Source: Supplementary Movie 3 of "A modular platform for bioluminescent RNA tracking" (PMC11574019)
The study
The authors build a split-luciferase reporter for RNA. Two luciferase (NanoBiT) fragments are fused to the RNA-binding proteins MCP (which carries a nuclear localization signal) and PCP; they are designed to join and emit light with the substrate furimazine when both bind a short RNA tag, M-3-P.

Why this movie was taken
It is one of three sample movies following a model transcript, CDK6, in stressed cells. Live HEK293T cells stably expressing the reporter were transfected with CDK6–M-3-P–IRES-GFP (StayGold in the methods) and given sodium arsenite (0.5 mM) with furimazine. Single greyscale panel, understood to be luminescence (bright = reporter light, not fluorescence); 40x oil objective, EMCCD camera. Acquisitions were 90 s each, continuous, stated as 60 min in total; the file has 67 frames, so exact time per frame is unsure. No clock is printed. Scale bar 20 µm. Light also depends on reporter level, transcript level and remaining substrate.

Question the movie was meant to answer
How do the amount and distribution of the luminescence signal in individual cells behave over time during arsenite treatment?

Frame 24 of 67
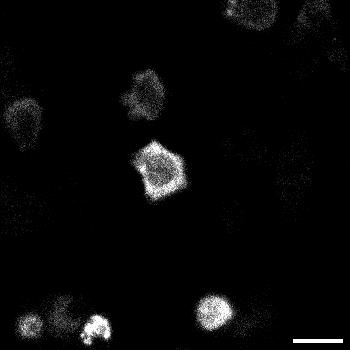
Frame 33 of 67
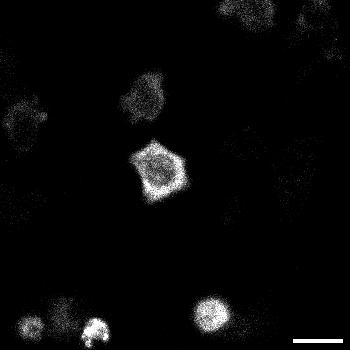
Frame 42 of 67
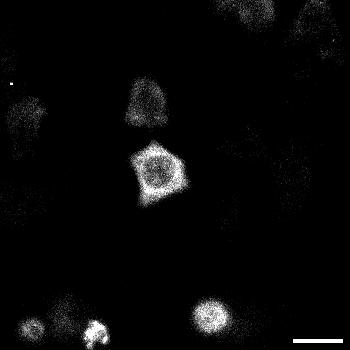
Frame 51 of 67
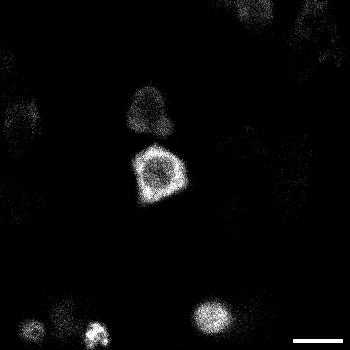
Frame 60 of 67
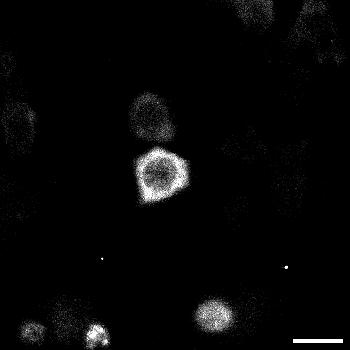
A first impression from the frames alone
One cell regains luciferase output while its neighbours fade. Seen: the central cell dims to about frame 24, then regains light to near its peak by frame 67. Over frames 42-67 the rounder cell, irregular cell and cell above all dim. Known: depletion of a shared furimazine supply should lower all cells. Inference: something cell-specific offsets it. Compaction and thickening is the simplest cause, but recovery starts while the cell is widening, so thickening alone does not explain the early part. More tagged CDK6 RNA, slower RNA decay when translation is blocked, more reporter joining or a focus shift remain possible. Rim saturation hides the true size.

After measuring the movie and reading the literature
One glowing cell partly recovers while others fade
In one of five well-measured arsenite-treated cells the RNA-reporter light drops by about a fifth, regains about half of that loss as the cell spreads, then holds steady while the other four keep dimming; the cause is untested, and one cell cannot show that its RNA changed.

The cause cannot be tested from this movie: there is no RNA count, second luciferase, volume, added substrate or unstressed control. What can be tested is whether the recovery is there. It is, but smaller than the reader said and in one cell of five measured.

With a mask that follows the central cell, light peaks at frame 10, falls to 82% of peak at frame 23 and climbs to 92% by about frame 45. It then holds near 0.91 of its early level instead of rising further. Part of the late climb in a simple box is the cell above moving in. Scatter is about 0.3% per frame, display gain is steady, and correction for clipped pixels leaves 0.81 rising to 0.91.

All four comparable neighbours end lower, at 0.58, 0.49, 0.34 and 0.65. Early on the contrast is weaker: the cell above is flat from frame 24 to 42. A top-right cell and a very dim cell also seem to regain light, but one lies at the image edge and the other near the black clip, so they neither count nor can be dismissed.

The reader was right that thickening does not explain the early rise: the footprint grows 11% while mean cytoplasmic grey barely changes. Light grows in all four quadrants, most at the lower left (about half) and upper right, where the footprint also grows most. An image-fixed version put nearly all of it at the lower left; movement exaggerated that. After frame 57 the cell compacts at constant total.

I prefer reshaping on top of cell-to-cell differences in loss, at about 50%, as an inference. Measurements speak against it as a full account: reshaping should conserve photons, the nuclear disc loses only about 7k while cytoplasm gains about 35k, and the rise survives clipping correction. A true gain through substrate entry, RNA stability or hook-effect relief therefore stays open. Focus gain is disfavoured since edges do not sharpen. Literature on RNA in stress points both ways.

The same score that finds this cell (0.080) finds no match in 11 tracked apertures across four other movies, the highest being 0.058.

The paper plots single cells diverging over an hour (Supplementary Fig. 10C), gives CDK6 cells at two times only (Fig. 13C), and its authors cannot separate RNA decay, reporter turnover and substrate loss. This is one further example of known single-cell variation, of low interest without raw data.

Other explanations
1) Focus or stage change, about 15%. Against: edge sharpness flat over about frames 15-35 and then falling; little light outside the cell. For: a shared dip in Movie 4, the pause in the cell above; the black clip could hide a wide veil.
2) Cell-specific furimazine entry or local substrate limit, about 13%. Could give rise and plateau; untested.
3) More tagged RNA or slower RNA decay in stress, about 10%. For: a true cytoplasmic gain remains after clipping correction, and stress stabilisation is published. Against: arsenite-induced RNA shortening is published too; nothing here measures RNA.
4) Hook-effect relief (RNA loss raising pairing in a bright cell), about 9%. The effect is shown in lysate; not tested in this cell.
5) Display gain drift, clipping or splicing as the whole cause, about 3%. Against: stable gain, no duplicates, rise survives correction.

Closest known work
Nearest, PMC11574019 (opened, passages plus figures): same reporter; Supplementary Fig. 10C shows single cells diverging over an hour. Left as new: only one cell's dip, half recovery and plateau under arsenite.
PMC4344486 (opened, passages): mRNA stabilisation in stress does not need visible granules; bears on a rival, no single-cell luciferase imaging.
PMC10491209 (opened, passages): 0.5 mM arsenite for 60 min in HeLa causes widespread 5' RNA shortening; points the other way.
PMC4383576 (not opened, abstract opening only): arsenite and mRNA decay over 24 h in fibroblasts.
PMC7826950 (not opened, abstract opening only): NanoLuc ionic-strength sensor; an untested lead for volume effects.
Seven searches returned no report of this pattern.

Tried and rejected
Fixed-box totals: the cell above enters the central box and the rounder cell shifts within its own. First watershed: merged the two upper cells after frame 56. Darkest-point nuclear estimate: biased low, replaced by a fitted disc. My earlier statement that nearly all of the rise is at the lower left: from image-fixed quadrants; with a tracked centre it is about half, so I withdrew it. Recovery score for the cell above (0.063-0.083): the aperture drifted 53 px or 15 px, in the first case onto the central cell; the masked trace shows no clear recovery (0.869 -> 0.886 -> 0.873). Dim and edge cells: not counted. Largest hits of the first automatic score in other movies (0.121 in a part of Movie 5's cell, 0.096 in Movie 1): untracked apertures with motion or overlap; tracked versions score 0.058 and 0.000-0.002. A check failed on a syntax error.

